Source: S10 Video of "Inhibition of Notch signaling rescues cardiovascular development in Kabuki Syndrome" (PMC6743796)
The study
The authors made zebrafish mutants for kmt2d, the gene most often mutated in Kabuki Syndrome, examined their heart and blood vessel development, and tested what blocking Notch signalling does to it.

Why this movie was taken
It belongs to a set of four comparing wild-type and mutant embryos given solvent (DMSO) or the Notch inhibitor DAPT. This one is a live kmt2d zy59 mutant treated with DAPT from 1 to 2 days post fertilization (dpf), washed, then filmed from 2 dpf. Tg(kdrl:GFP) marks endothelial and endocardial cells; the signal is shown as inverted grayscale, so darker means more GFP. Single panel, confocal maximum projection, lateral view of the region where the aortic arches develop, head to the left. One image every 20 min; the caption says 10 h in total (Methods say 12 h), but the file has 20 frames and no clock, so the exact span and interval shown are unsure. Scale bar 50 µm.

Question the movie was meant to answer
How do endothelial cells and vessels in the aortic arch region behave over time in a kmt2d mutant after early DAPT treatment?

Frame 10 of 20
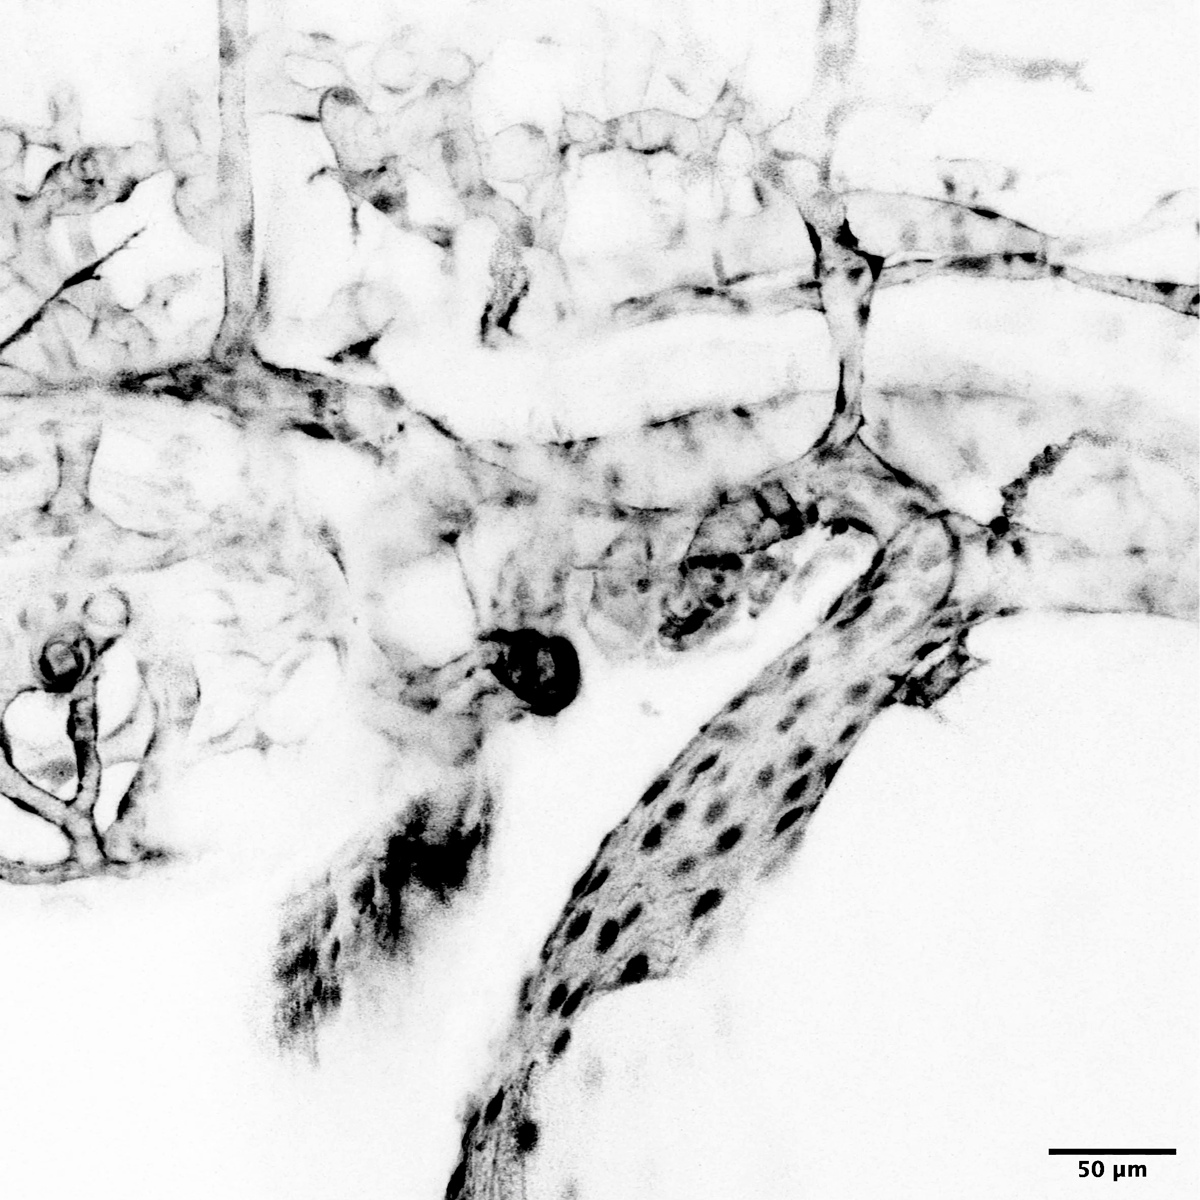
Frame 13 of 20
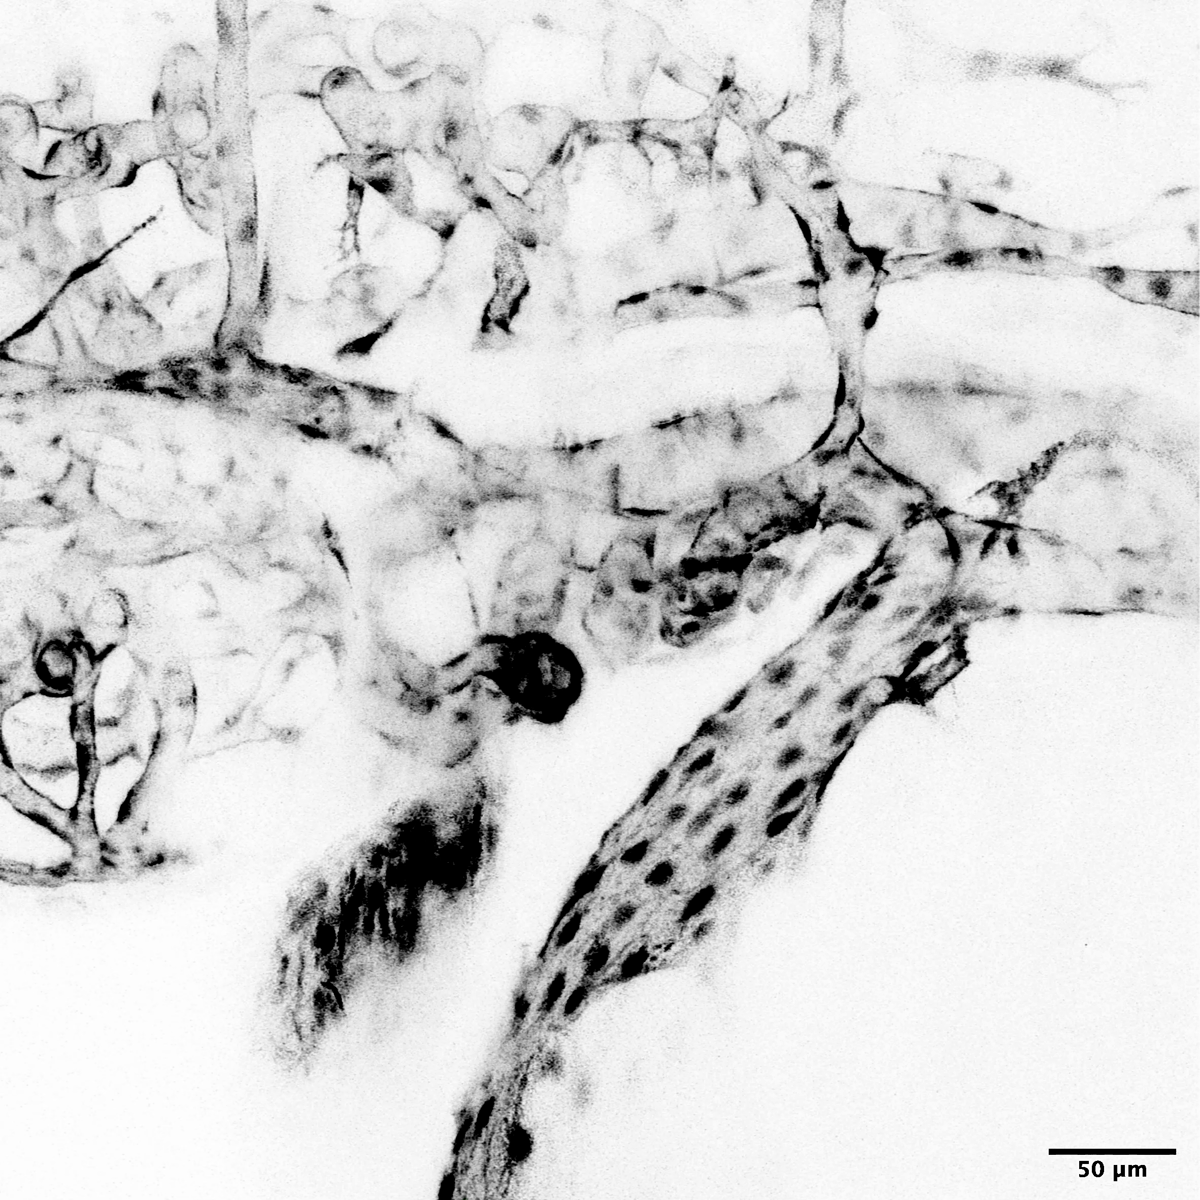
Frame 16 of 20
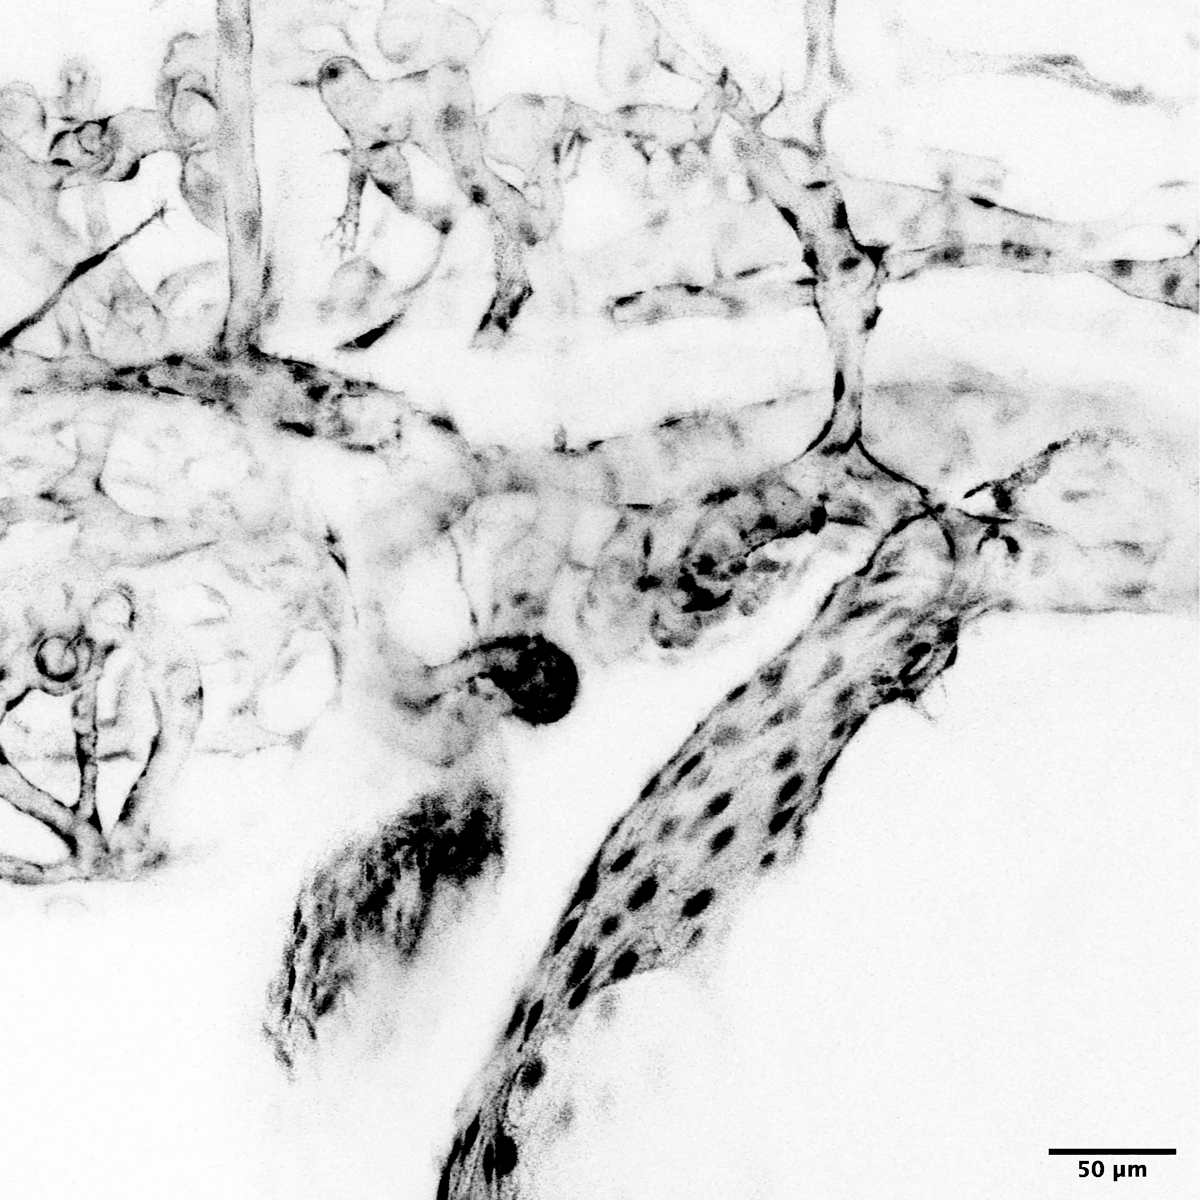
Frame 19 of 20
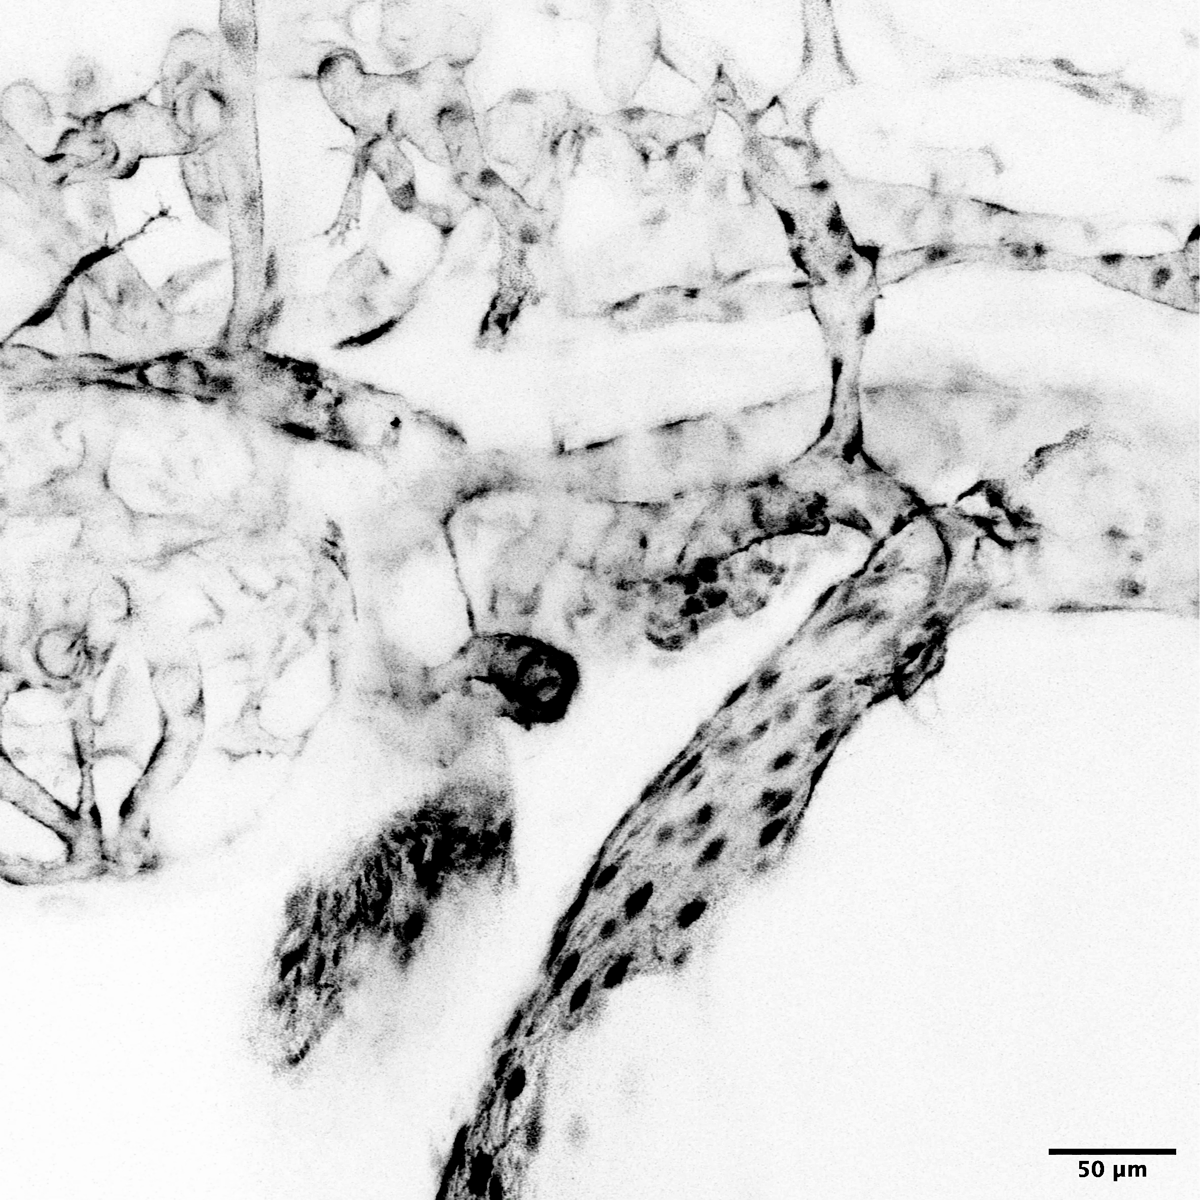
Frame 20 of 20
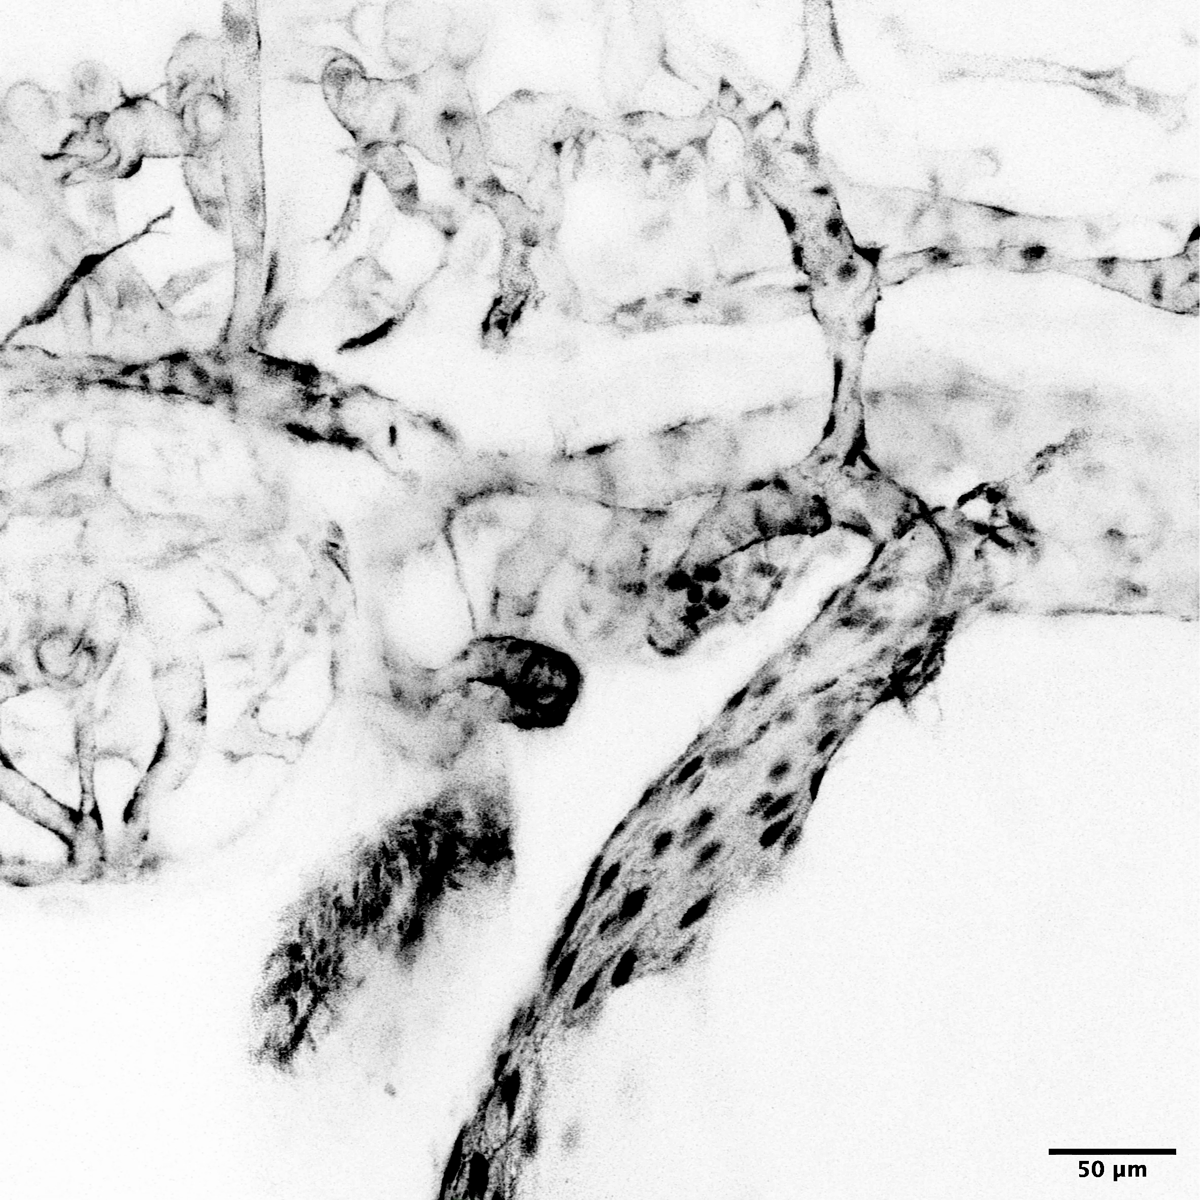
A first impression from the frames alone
Rounded GFP-rich cells gather into a cluster where open arch tubes are expected. Frames show: early on, the GFP-rich cells here are mostly elongated or irregular. From about frames 10-12 compact round bodies appear. Their arrangement changes at every frame, and by frames 18-20 several sit side by side as a tight cluster. No open tube appears in the same place. Established: kdrl reporters can persist in blood progenitors derived from endothelium, and endothelial cells round up in division or death. Inference: arch endothelium may be losing its flattened tube-building shape, dying, or releasing or collecting blood progenitors. Progenitors on their way to the nearby thymus are one speculative option. The notes say that wild type also shows small round cells here, so this need not be a mutant trait.

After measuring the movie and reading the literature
Round glowing cells gather beside unfinished gill-arch vessels
In one drug-treated mutant fish embryo, five compact, brightly labelled bodies end up packed together beside the unfinished gill-arch arteries; similar small round bodies are seen by eye in untreated mutant and normal embryos, so they may be young blood cells near the future thymus, but what they are was not tested.

What these bodies are is untested: no blood, thymus, nuclear or death marker exists in this movie, and cells cannot be tracked at its interval. 

What is seen is narrower than the first reading. Below the lateral dorsal aorta, where posterior arches should form, this one DAPT-treated kmt2d mutant ends with five packed GFP+ bodies, 6.9-8.9 µm across, aspect 0.64-0.76 (frame 20). They match the cardinal vein's presumed nuclei in size and are rounder (vein median aspect 0.32-0.46). No unusual drift accompanies frames 17-20.

Several measurements go against a gradual rounding and gathering. Neither automated count rises, although neither isolates the visible cluster. Frames 13-17 already hold merged dark masses there, which look resolved into bodies only in frames 18-20. The arch changes no faster than nearby vessels. Nor is the place free of tube-like structure: ring-like walls surround the bodies.

Small round bodies are visible in 4 of 5 other movies: the untreated mutant S8 most clearly, from its first frame, wild types S7 and S3, and mutant S4 less clearly. They are not evident in DAPT-treated wild type S9. Strict counts support only S8 (up to 5, against 2 in S7 and 1 in S9). The five-body cluster is in none of the five. So round bodies here do not appear to require DAPT, and by eye not the mutation either.

My best reading, about 45%, is GFP-retaining blood or lymphoid progenitors near the forming thymus, at a stage when thymus colonisation is imaged in zebrafish (review). Close behind, about 35%, is arch endothelium or its nuclei in a slow sprout: the authors report high endothelial activity here in untreated mutants, and arch formation by 3.5 dpf after DAPT. Division and death are less likely and untested at this stage and site; the paper's assays are later or in heart.

The parts of the paper I read do not report the cluster. Fig 9D, labelled as the last time point, matches frame 1 by eye and lacks it. A labelling slip is likelier than a reversed file, since signal falls with frame number in S8 and S9, but S10 shows no such trend. Other figures, including DAPT Figs 7 and 8, were not opened before calls ran out.

This is probably ordinary biology, seen in one embryo. Runx1 or cd41 and nuclear endothelial reporters, filmed every 2-5 min in all four groups, would settle it.

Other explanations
1) Arch endothelial cells or angioblasts, rounded or with nuclei projected close together in a slow sprout: about 35%. For: same size as presumed vein nuclei; wall-like loops around them; no excess decorrelation; the paper notes 'unusually high levels of endothelial cell activity' here in untreated mutants and formation of AA3-AA6 by 3.5 dpf after DAPT. Against: rounder than vein nuclei; round bodies seen by eye beside open wild-type arches.
2) Dividing endothelial cells: about 9%. For: large masses in frames 15-17 appear to resolve into several bodies. Against: no division is visible; pH3 at 3 dpf does not differ significantly between genotypes, though that assay is later and without DAPT.
3) Dying cells: about 6%. For: rounding, condensation. Against: no fragments or GFP loss by the end; the paper finds no raised apoptosis, but in heart at 5 dpf. Not tested here.
4) Projection, focus or heartbeat only: about 5%. For: the frame 6-7 jump, saturation, no z. Against: no jump at 17-20 and several separate outlines.

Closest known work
Nearest opened: PMC5840141 (passages), a review of live imaging of lymphoid progenitors colonising the fish thymus, zebrafish 2.5-5 dpf. Same: process and stage, site by inference. Differs: no kdrl reporter, kmt2d or DAPT in what I read. Left as new: only a tight late group of five kdrl:GFP+ bodies in one DAPT-treated kmt2d embryo, identity unknown.
PMC5338034 (opened, passages): stat4 loss reduces PAA3-6 angioblasts, stenotic arches, no raised precursor death by TUNEL. Supports rival 1; no late round cluster.
PMC6743796 (source, opened): same embryo; cluster not described in what I read.
PMC6747487 (opened, little returned): fish thymus review.
Abstract only: PMC7847271, PMC10114070 (arch artery progenitors), PMC11099208 (KMT2D in mouse T cells), PMC10415179 (HSPCs). The seven or so searches returned no report of this cluster; they cover only open papers' titles and abstracts.

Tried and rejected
Disc-minus-ring counts in six movies: no group difference (S10 10-21, S7 20-31, S8 12-21, S9 15-24, S3 15-26, S4 2-9); unusable because vessel wall is counted, and display scaling and region size differ. Strict roundness counts: no rise in S10; S8 up to 5, S7 up to 2, S9 up to 1; insensitive to the visible cluster. Local decorrelation: no sign of special mobility. Fig 9D frame match by eye only; figures were not readable in the sandbox. S9 zoom used raised gain, which can clip faint cells, so its absence rests on that and the ungained sheet. Rejected: that the round bodies are specific to mutant plus DAPT.

